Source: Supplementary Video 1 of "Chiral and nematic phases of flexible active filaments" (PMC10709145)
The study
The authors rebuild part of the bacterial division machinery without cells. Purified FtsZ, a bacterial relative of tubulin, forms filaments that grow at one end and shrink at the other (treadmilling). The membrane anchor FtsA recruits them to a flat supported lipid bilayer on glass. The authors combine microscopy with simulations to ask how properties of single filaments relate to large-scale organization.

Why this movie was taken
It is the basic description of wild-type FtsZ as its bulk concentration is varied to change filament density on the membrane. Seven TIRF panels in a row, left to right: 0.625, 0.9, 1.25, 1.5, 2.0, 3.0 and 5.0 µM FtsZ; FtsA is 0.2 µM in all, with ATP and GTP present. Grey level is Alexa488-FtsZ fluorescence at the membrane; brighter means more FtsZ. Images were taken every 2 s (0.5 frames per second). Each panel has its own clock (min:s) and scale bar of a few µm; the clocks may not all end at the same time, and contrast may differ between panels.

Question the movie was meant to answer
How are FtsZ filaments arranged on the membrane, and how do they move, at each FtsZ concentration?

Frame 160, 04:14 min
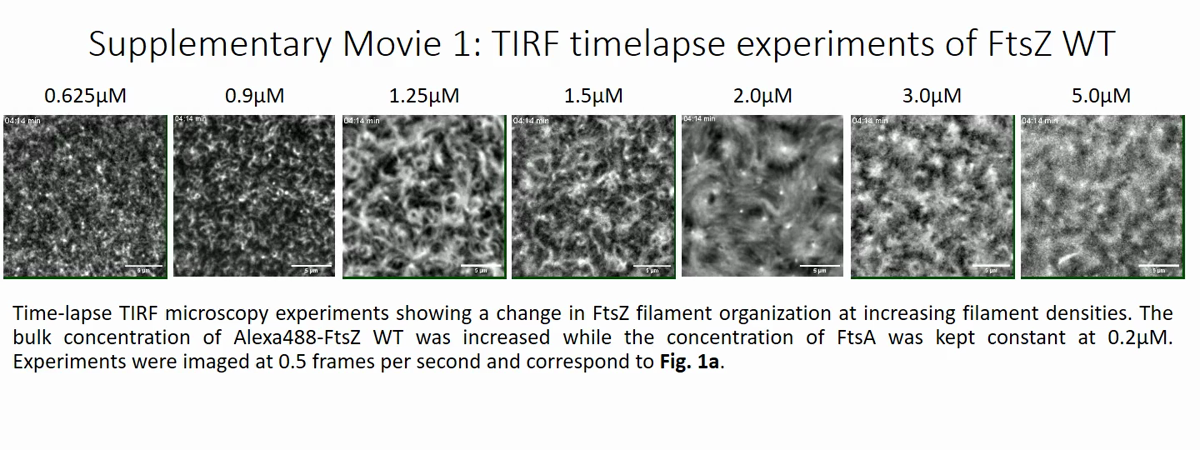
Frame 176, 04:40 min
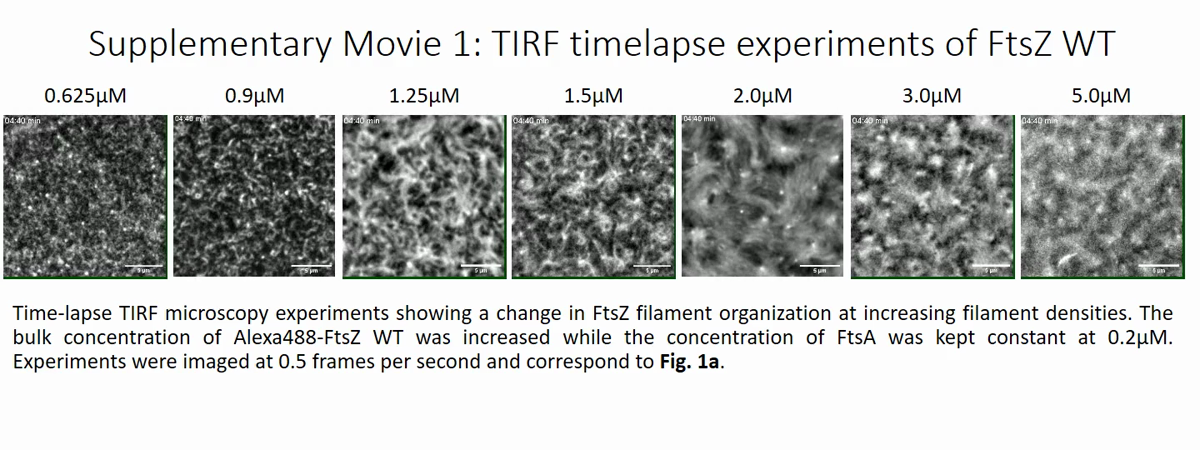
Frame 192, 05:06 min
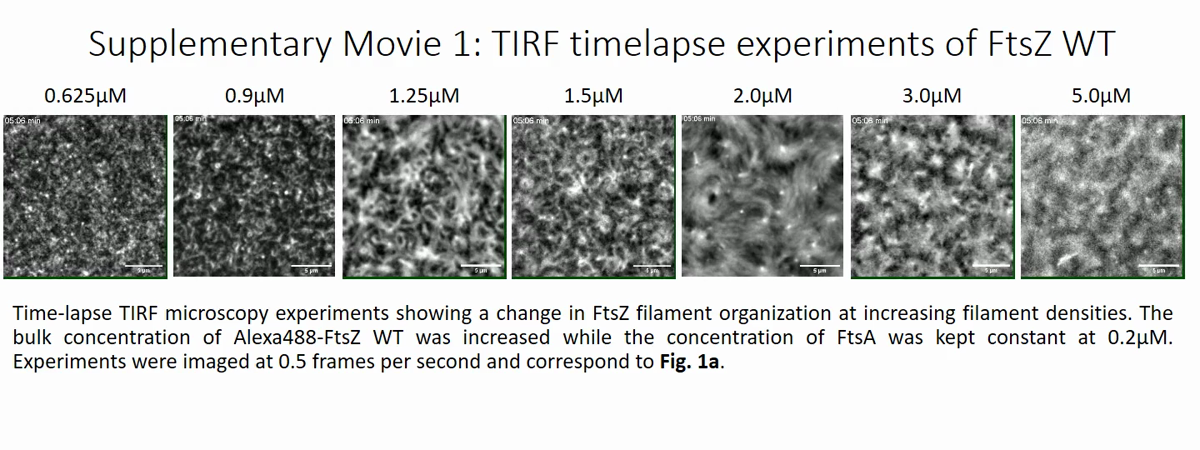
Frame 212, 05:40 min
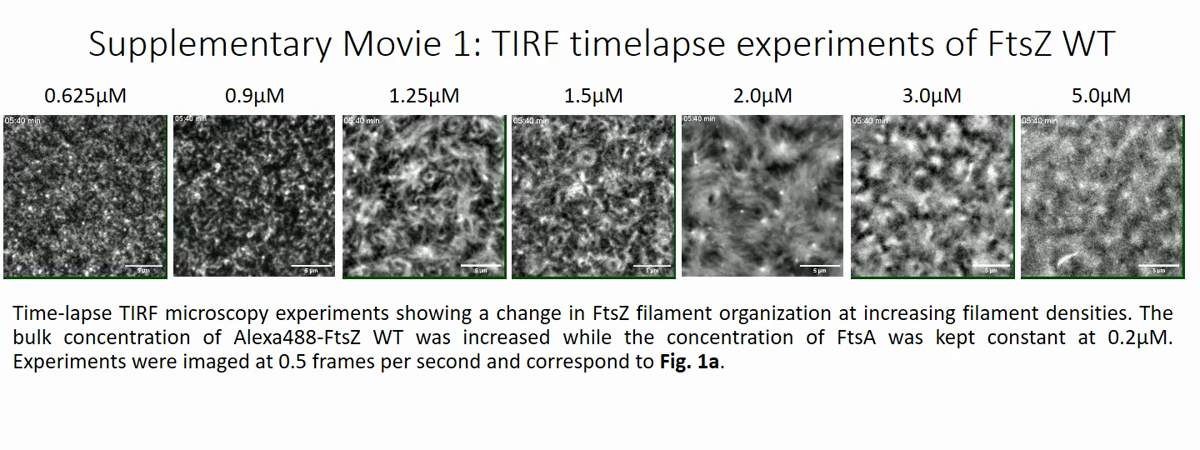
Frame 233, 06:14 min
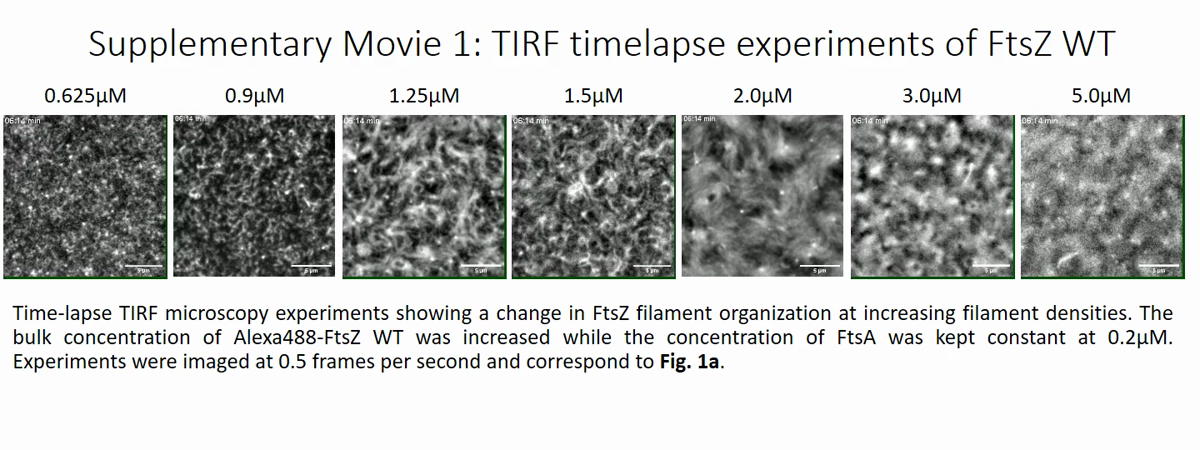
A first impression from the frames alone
One-ended FtsZ rod that grows but never shrinks, and appears to slow as it lengthens. Seen: a bright streak appears at about 04:00. One end stays fixed while the other extends, to about 2 µm by 05:10-05:40, 3 µm by about 06:14-06:46, 4 µm by 08:22, about 5 µm by 09:54, and only somewhat beyond 5 µm at 11:30. The average is roughly 10 nm per second with no visible shortening, and the lengths suggest early growth was faster than late growth. Established: a treadmilling FtsZ filament should lose subunits at its rear and move on. Inference: the rod is a second FtsZ state, perhaps a laterally bonded bundle with blocked depolymerisation. Slowing could reflect local depletion, a limited supply of FtsA, thickening instead of lengthening, or the tip leaving the evanescent field.

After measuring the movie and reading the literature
One FtsZ rod lengthens from one end only
In a dense carpet of the bacterial division protein FtsZ, one bright rod stayed fixed at one end and lengthened from the other for about eight minutes, at roughly a quarter of the protein's usual treadmilling speed, and seven other rods also lengthened but not all from one end only.

What cannot be tested here comes first. There is no photobleaching of a rod, no lipid or FtsA channel, and no electron or force microscopy of a rod, so the cause of what follows is inferred.

FtsZ filaments treadmill: they add subunits at one end and lose them at the other, so they normally move on. In the 3.0 µM panel one bright rod does not. Its kymograph is a one-sided wedge. A spot appears at about 144 s, brightens, then lengthens to 5.1 µm by 680 s, with rear speed -0.07 nm/s and tip speed 10.6 nm/s. The paper's treadmilling average is about 40 nm/s. Random lines almost never give such a wedge (2 of 3,000 at a much looser level), and the panel does not drift. The first reader's lengths hold; the onset was earlier.

The claimed slowing does not hold. Two measures disagree (16, 10, 8, 10.5 against 10.6, 11.9, 8.9 nm/s), and after 600 s the tip meets a bright patch that was always there.

I measured seven more rods, two in wild type and five in the L169R mutant. All eight lengthen. But only two of the seven with both ends in view, the named rod and one L169R rod, are one-ended by both methods, and two grow outward at both ends. Two of 15 ends show small net inward shifts by one method. So lengthening is shared; a blocked end is shown for one wild-type rod only.

The best reading, at about 50%, is a laterally associated bundle with suppressed loss. The mutant is called a bundling mutant with slower turnover and bidirectional growth, which fits. Against it, force microscopy frames of dense wild type show no thick isolated bundle and the paper argues for weak, transient contacts. An FtsZ-coated membrane fold stays open at about 25%: bright ring-shaped bodies appear in the STED fields. An aggregate or a refilled track is also open.

The paper pictures about eight such rods at 5.0 µM in Fig. 1a, under the label 'no apparent large-scale organization'. I found no account of their growth in the passages read. The nearest paper opened, PMC5979038, reports nucleated polar growth at about 60 nm/s and, at high density, bundles that arrest treadmilling. What is left as new is one measured growing rod with a fixed rear in an FtsA-anchored carpet: a new case of a known kind. Photobleaching a rod and adding a lipid channel would decide.

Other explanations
1. FtsZ/FtsA coating a growing membrane fold or tubule, about 0.25. For: one narrow, slightly curved bright line; no lipid channel; STED fields contain bright ring-shaped bodies that look like coated vesicles or membrane defects (inference). Against: about eight short rods in the published 5 µM field, rods in L169R too; experiments with defective bilayers were excluded by the authors. Not excluded.
2. Aggregate of inactive or labelled protein adding subunits, about 0.12. For: growth without visible loss, at variable rates and at either end. Against: nothing decisive.
3. Treadmilling filaments recruited to a persistent track, so the rear only looks blocked, about 0.1. For: carpet FtsZ exchanges in about 15 s at high density. Against: rear fixed within 0.07 µm, which does not exclude exchange inside the rod.
4. Scratch, drift, focus or display artefact, about 0.03. Against: drift and null tests; rod absent before about 140 s.

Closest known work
Nearest: PMC5979038 (opened, passages). Same: membrane FtsZ shows polar, stepwise growth from a nucleation point, about 60 nm/s; at high density it forms 'isotropic bundles' whose lateral contacts 'arrest treadmilling filaments, increasing their mean effective length'. Differs: FtsZ-YFP-mts without FtsA; growth leads to curved ring precursors that break at the trailing region. Left as new: one measured case of a rod in an FtsA-anchored dense carpet with a fixed rear for minutes and about 11 nm/s tip growth, plus its brightening phase.
PMC10709145 (source, opened): pictures rods in Fig. 1a; L169R filaments grow bidirectionally with rare shrinkage; rod growth unmeasured.
PMC6016244 (opened, passages): long, straight, apparently static FtsZ at high ZipA density, mostly unbundled by EM; different anchor, no growth of a rod.
PMC7320174 (opened, passages): static filaments or rings in linker or GTPase variants; not WT.
PMC9098913 (opened, passages) and PMC11473364 (opened, passages): same system; no such rods in the passages seen.
PMC5508204, PMC6917738: search openings only.

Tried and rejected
My first draft said rods lengthen 'mostly at one end' and that none receded: withdrawn after one end rule was applied to all; only 2 of 7 testable rods are one-ended by both methods, 2 are two-ended, and 2 of 15 ends show small net inward shifts by one method. Threshold ends jump by up to 1.87 µm beside bright neighbours (M3d), and edge fits in a check hop in places, so individual rates of weak rods are rough. Slowing with length: rejected as unproven. Late stall: confounded by a static patch. Thickening: blocked by likely display clipping. 2.0 µM candidate rod: no clean growth. Drift and duplicated frames as causes: rejected. Seven searches found no direct match; a check was aimed at needle-like, unidirectional rods.

